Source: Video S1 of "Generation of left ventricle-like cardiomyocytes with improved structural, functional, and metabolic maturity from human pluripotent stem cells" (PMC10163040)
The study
The authors direct human pluripotent stem cells towards left ventricle cardiomyocytes by setting the early mesoderm signals (activin A, FGF2, BMP4 and the WNT activator CHIR99021), then inhibiting WNT, and blocking retinoic acid signalling with AGN193109. They compare these cells with cardiomyocytes made by the standard WNT-ON/WNT-OFF protocol, looking at structure, metabolism, electrical activity, calcium and force.

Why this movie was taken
It is part of the description of the inner structure of the cells at day 20 of differentiation. The cells were made with the left ventricle protocol from a human induced pluripotent stem cell line carrying MYL2-GFP (Allen Institute, AICS-0060-027). Green is MYL2-GFP, the ventricular form of myosin light chain 2, a component of the sarcomeres. Single panel, confocal time-lapse; no standard-protocol cells are shown alongside. No drug or electrical pacing is mentioned for this movie. The frame interval, total duration and scale are not stated.

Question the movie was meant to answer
How is MYL2-GFP arranged inside these cardiomyocytes at day 20, and does anything in that arrangement change or move during the recording?

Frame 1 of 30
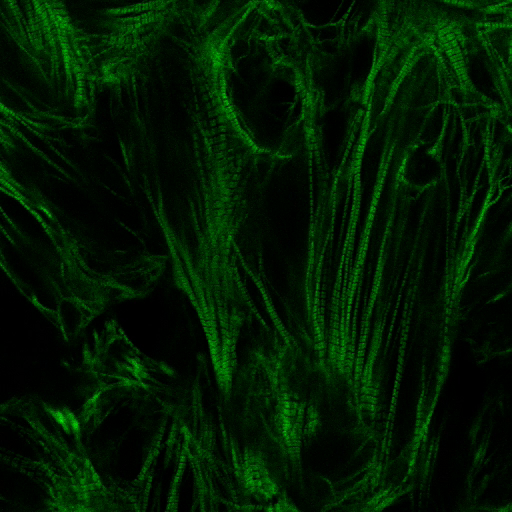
These cardiomyocytes have assembled their contractile machinery into striated myofibrils, and MYL2-GFP shows where the thick filaments lie. MYL2 is the regulatory light chain that wraps the lever arm of the ventricular myosin head, so the bright stretches should be A-bands. Two kinds of dark line cross them, clearest on the thin fibril right of the large dark space: a deep gap that repeats once per sarcomere, which should be the I-band with its Z-disc, and a fainter dip midway, probably the head-free bare zone at the M-line. In a beat, calcium binds troponin, myosin heads pull actin inward and the I-bands narrow while the A-bands keep their length.

At day 20, long parallel myofibrils run along the central cells, and in the tapering bundle neighbouring fibrils are partly in register, their dark lines joining into short steps across it. Order is uneven: other fibrils are thin, branched or cross at angles, and some curve around dark, myosin-free spaces, probably nuclei or gaps between cells. This mixture fits the immature state typical of stem-cell-derived cardiomyocytes. The widespread signal means many cells here already make the ventricular light chain, although MYL2 alone does not distinguish left from right ventricle. One frame cannot tell whether the sarcomeres are relaxed or shortened.

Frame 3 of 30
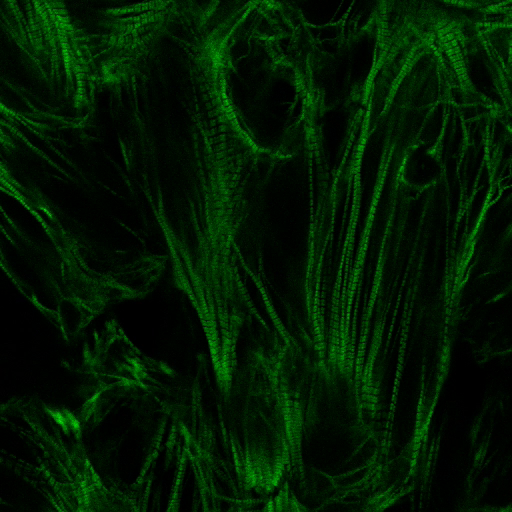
A contraction begins while this frame is being recorded. At first nothing shifts; then, within one frame step, myofibrils in the lower part of the field move while those above keep their places. The upper limit of the movement lies at about the same level in separate cells across the field, and below it the displacement generally grows. A real wave would hardly stop along one straight line through so many cells, so a line-by-line scan has most likely caught the whole sheet starting to beat partway down the frame. The cells are therefore probably activated almost together, not as one local group.

Below the tips of the long central bundles, a broad striated patch with a side lobe gives way to a straighter, narrower bundle, and a striated block beside it comes into view. Fibrils in the neighbouring lower-left cell also shift, whereas those right of the patch move less at the same level, so stiffness or anchorage probably differs. Assembly or turnover of MYL2 would be too slow for so sudden a change. Existing myofibrils were more likely pulled along their axis and partly through the focal plane, which also means that different fibrils entering focus could make the bands look closer.

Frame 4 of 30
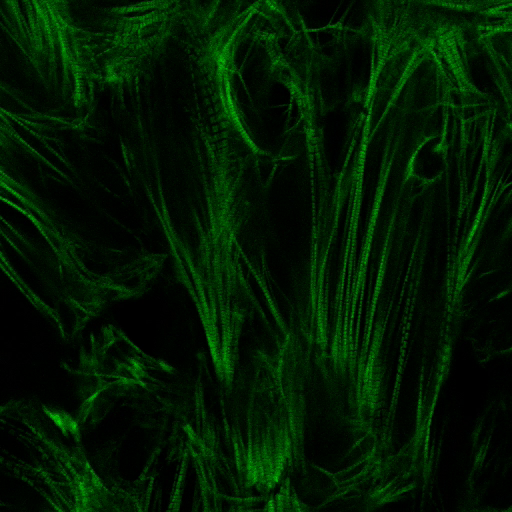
The contraction now fills the field: the upper and central myofibrils that had been recorded before the beat began are displaced as well, as expected of a coupled sheet.

Along the curved fibril beside the large dark space, the deep I-band gaps fade and leave a fine ripple. That ripple repeats about twice per sarcomere, so it is not a set of very short sarcomeres; I-bands have probably narrowed until they look like the bare zones between them. The ripple is about 10% closer than at rest, which is direct, if modest, evidence that actin has slid inward and these sarcomeres have shortened. Motion blur may add to the loss of contrast.

Shortening is uneven: the thin fibril right of the dark space keeps its deep gaps and nearly its resting band spacing, so at this moment it is probably weakly activated or held out by stronger neighbours. The upper right fibrils pull straight. The small myosin-free space moves by about one sarcomere length, loses roughly a quarter of its area and is drawn into a teardrop, as if its surrounding fibrils were under tension. The overall fibril layout survives, so this is mechanical deformation rather than remodelling.

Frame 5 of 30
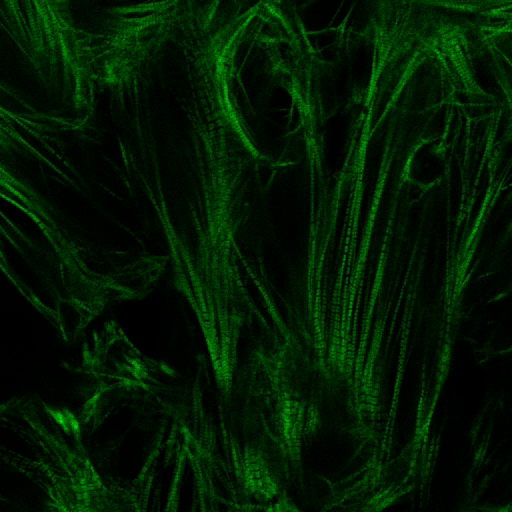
The beat is ending, but relaxation is only partly recorded: the lower myofibrils are almost back at their resting positions while the upper ones are still displaced. Below the bundle tips, the straight, narrow bundle gives way to the broad striated patch with its side lobe, which supports reversible displacement of existing fibrils, some of it through the focal plane. Higher up, the curved fibril keeps its fine, shortened ripple and the upper right fibrils are not yet fully slack. The thin fibril right of the large dark space now has bands closer than at rest, so it does contract, only later than the curved one was caught doing so.

Relaxation is not uniform within a fibril either. In the long bundle between the two myosin-free spaces, a few sarcomeres open dark gaps deeper and wider than their resting I-bands, while nearby ones stay finely banded. These sarcomeres are probably pulled past their resting length as they yield to neighbours that still generate force. In other stem-cell-derived cardiomyocytes, single sarcomeres overextend in this way mostly at the end of contraction (PMC13574337). Calcium was not imaged, but its removal by SERCA and the sodium-calcium exchanger normally lets myosin heads detach, after which titin and the stretch of neighbouring cells probably restore length.

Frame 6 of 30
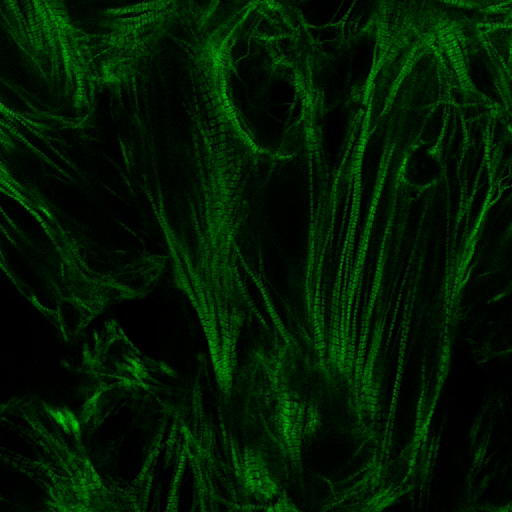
Relaxation now reaches the upper cells, so the whole network is close to rest; the upper fibrils lie within about a tenth of a sarcomere of their settled positions. In the previous frame they were still blurred and taut while the lower bundles had already settled. Now A-bands and I-bands separate clearly along the curved fibril beside the large dark space and in the bundles next to it, while the lower myofibrils barely change. A scan running from top to bottom would record the upper cells earlier in the same relaxation, so this order does not show that the lower cells relaxed first.

The extra-wide gaps in the long bundle between the myosin-free spaces have closed to ordinary I-bands, so the overstretched sarcomeres were pulled back rather than damaged.

The upper right fibrils, straight under load, become wavy, and a side branch that had been pulled straight against its bundle now bends. Once myosin heads stop generating force, these fibrils are probably slightly too long for the distance between their attachments and buckle. The recovered striations and branching suggest elastic recoil without lasting rearrangement.

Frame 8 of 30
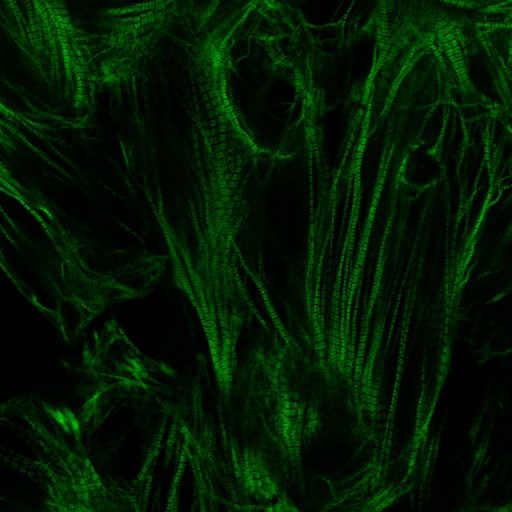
The cells settle into diastole. In the first of these two frame steps the upper fibrils still creep by a few hundredths of a sarcomere, too little to see easily, while the lower ones do not; in the second step nothing moves measurably. This is probably the slow tail of relaxation, as the last attached heads release and elastic elements finish restoring length. It is strongest in the upper cells because the scan reached them earliest. The dark I-bands are open along the curved fibril and in the broad bundle beside it, the upper right fibrils stay wavy and the striated patch below the bundle tips keeps its side lobe.

This steady rest strengthens the reading that the displacement was a discrete beat rather than slow drift or focus wander. With no pacing mentioned, the beat was probably spontaneous. In other stem-cell-derived cardiomyocytes the pacemaker current is too small to trigger beats alone, and calcium release from internal stores works together with membrane currents to bring the cell back to threshold (PMC5808345). Neither voltage nor calcium is visible here, so the cause of the next beat, if one comes, remains inferred.

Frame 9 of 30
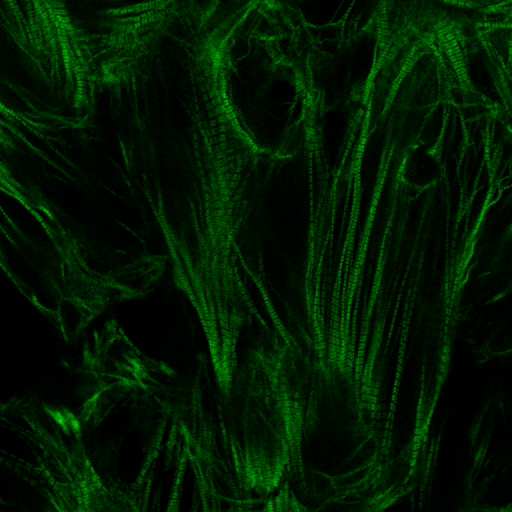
A second beat is starting, so these cardiomyocytes contract repeatedly, probably through their own pacemaking, since no pacing is mentioned. It appears six frame steps after the first; without a frame interval, that gives no rate.

The lower myofibrils repeat their earlier movement: the broad patch and its side lobe give way to a straight, narrow bundle with finer bands, the striated block beside it reappears, and fibrils in the lower-left cell shift. Such close repetition suggests that the same anchored fibrils are pulled along the same path, again probably partly through focus.

The upper fibrils remain relaxed, and movement again begins at about the same level in separate cells across the field, as expected when a scan catches a nearly simultaneous beat partway down. Fibrils to the right of the patch start to move at about that level too, but toward the lower end of the patch they travel only about a third as far and keep open I-bands. They therefore share the onset but deform less so far, probably because of differences in force, stiffness or anchorage rather than a late activation.

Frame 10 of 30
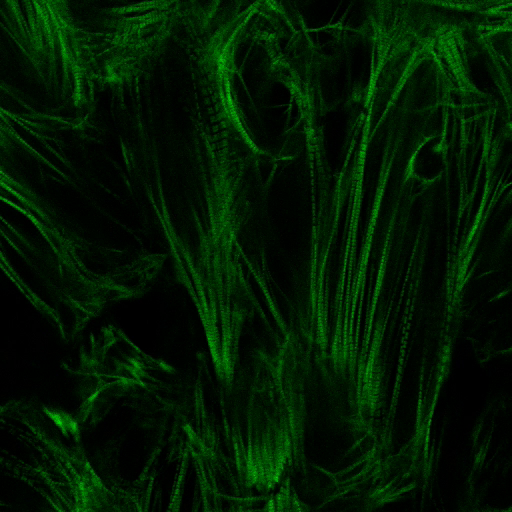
The second beat now appears in the upper cells too, repeating the sequence of the first: lower fibrils in one frame, then nearly the whole network in the next. Along the curved fibril beside the large dark space, deep I-band gaps again give way to a fine ripple about 10% closer than at rest, the same change as in the first beat, as expected if cycling myosin heads slide actin inward by a similar amount. The wavy upper right fibrils pull straight. The small myosin-free space again moves by about a sarcomere length, loses about a quarter of its area and has its edge drawn to a point, so tension is probably following the same attachments in each beat.

Shortening remains uneven. The thin fibril right of the large dark space keeps open I-bands at almost its resting band spacing, as it did at this stage of the first beat, perhaps because it is held extended by stronger neighbours or activates more slowly. The fibrils right of the lower patch, which had moved only slightly a frame ago, now shift well over twice as far and lose much of their clear banding, although still less than the patch itself. The recognisable layout still favours reversible deformation over remodelling.

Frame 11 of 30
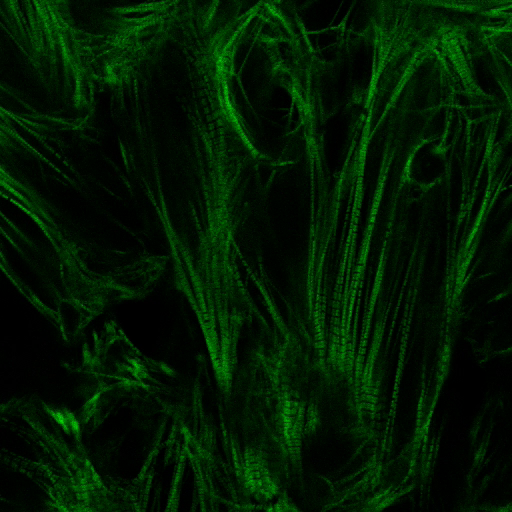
The second beat is ending, with the lower myofibrils lengthening again while many upper ones still look under load. The broad patch with its side lobe returns as myosin heads detach and elastic recoil probably pulls these fibrils back, partly through focus. Higher up, the curved fibril keeps its fine, closely packed bands and the upper right fibrils have not fully slackened, as a scan recording the upper cells earlier in relaxation would give. The thin fibril right of the large dark space loses some of its clear banding and its bands draw closer than at rest, so it shortens after the curved fibril was caught shortening.

In the long bundle between the two myosin-free spaces, single sarcomeres again open gaps deeper and wider than resting I-bands. Some lie near a site that opened at this stage of the first beat, on the outer fibril, but others are new. Changing sites suggest that the weak point in a chain is partly chance rather than a fixed defect; in other stem-cell-derived cardiomyocytes such overextensions are also largely stochastic from beat to beat (PMC13574337). A shift in focus could deepen a gap but would not readily widen the band spacing. While one sarcomere yields, its neighbours can stay short.

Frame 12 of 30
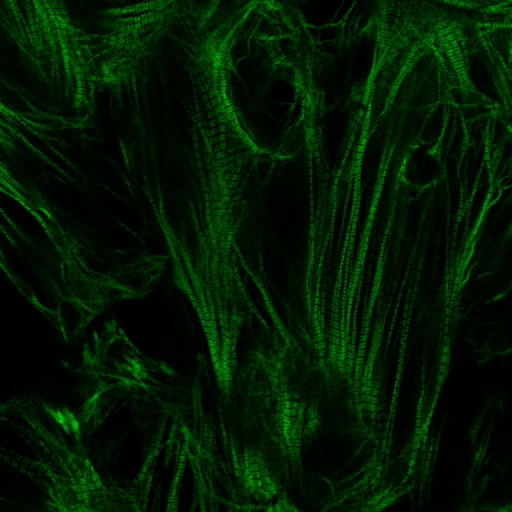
The second relaxation is now nearly complete, with the upper cells lengthening back almost to rest while the lower myofibrils barely change. Along the curved fibril and the broad bundle beside it, fine, crowded striations open into distinct A-bands separated by dark I-bands, as expected when myosin heads release actin and the filaments slide apart. The thin fibril right of the large dark space regains its clear bands and resting spacing, and the overstretched gaps in the long bundle close again, so both late shortening and overextension are reversible.

Slack also returns: the upper right fibrils become wavy, the side branch bends where it meets its bundle, and the small myosin-free space shifts back. The same fibrils buckle after both beats, suggesting stable attachments and passive recoil.

Both beats pass through the same four-frame sequence, so the beat interval must be close to six scans, and the two beats are alike in timing. In both, the start of movement lies at about the same level across separate cells, so the repeated lower-then-upper order is best explained by the scan. A small conduction delay could still be hidden within it.

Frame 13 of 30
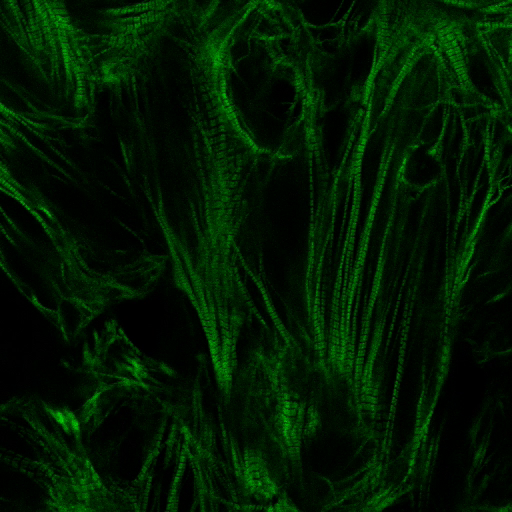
The cells are in diastole after the second beat, and the myofibrils hold the same resting layout they reached after the first. The upper right fibrils stay wavy, the small myosin-free space keeps its rounded outline, and the striated patch below the bundle tips keeps its side lobe. With most myosin heads presumably detached from actin, passive elements such as titin and the stretch of neighbouring cells probably set this length.

One slight change remains: the upper fibrils move by a last few hundredths of a sarcomere, and in the broad bundle beside the curved fibril the dark I-bands look a little crisper and step more clearly across neighbouring fibrils. The lower cells show no such creep. The same small movement, strongest in the upper cells, followed the first beat, so it is probably the slow tail of relaxation rather than scan noise: the scan meets the upper cells earlier after the beat, when a little tension is still being lost.

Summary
These cardiomyocytes use existing striated myofibrils to contract as a coupled sheet, then recoil to the same layout. MYL2-GFP marks A-bands; the deep gaps between them, the I-bands, narrow as sarcomeres shorten. The notes cover frames 1–13 of 30; times are frame numbers, since no interval is given.

The cells are at rest in frame 1. In the first beat, lower fibrils move by frame 3 and most of the network by frame 4. By frame 5 the lower fibrils have nearly relaxed while upper ones stay displaced; all are close to rest by frame 6 and still in frame 8. The second beat repeats this in frames 9–12, and the cells rest again in frame 13. Three more beats follow later in the file, starting in frames 15, 21 and 27. The lower-to-upper order is best explained by the scan: movement starts at about the same level across separate cells, and in later beats this level lies higher, so the beat interval is slightly under six frames. Cells that seemed late in early beats are then caught starting at once.

Calcium presumably activates each beat, with myosin detachment and elastic recoil ending it, but only the myofibril movement is visible. The beating is probably spontaneous.

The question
The movie answers this clearly for arrangement and largely for movement. MYL2-GFP forms regular A-bands, often split by a faint central dip that is probably the bare zone, along mostly long, parallel myofibrils, partly in register, with some branched, curved or crossing fibrils (frames 1, 8 and 13). The fibrils contract and relax in repeated beats (frames 3–6 and 9–12), while the resting layout returns almost unchanged, so I see movement without remodelling.

Shortening can be measured in places: bands along the curved fibril are about 10% closer in frames 4 and 10. It cannot be given for the whole network, because blur and focus shifts also hide I-bands. Beats per minute, left ventricular identity and any advantage over standard-protocol cells cannot be judged.

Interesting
1. During relaxation (frames 5 and 11) a few sarcomeres in the long bundle between the two myosin-free spaces open gaps deeper and wider than at rest, at partly different sites in each beat. Such gaps are absent at rest and at peak contraction, and return in the later beats. They may be brief overextensions, as described in other stem-cell-derived cardiomyocytes (PMC13574337). The gaps are clear; the cause is a guess. Test with fast line scans, a Z-disc marker and softer or stiffer substrates.

2. Fibrils do not shorten together. The thin fibril right of the large dark space keeps nearly its resting spacing in frames 4 and 10, when the curved fibril is shortened, and its bands are closer in 5 and 11. Strong fibrils may hold it extended, or it may activate later; scan timing contributes. Confidence is moderate. Test with fast imaging and calcium imaging.

3. The small myosin-free space moves by about one sarcomere length and loses roughly a quarter of its area with each beat (frames 4 and 10), while nearby upper right fibrils change from wavy to straight. If it holds a nucleus, that nucleus may be cyclically strained, with possible mechanical signalling. The movement is clear; its identity is uncertain. Test with a live DNA dye and by disrupting nesprin links between nucleus and cytoskeleton.

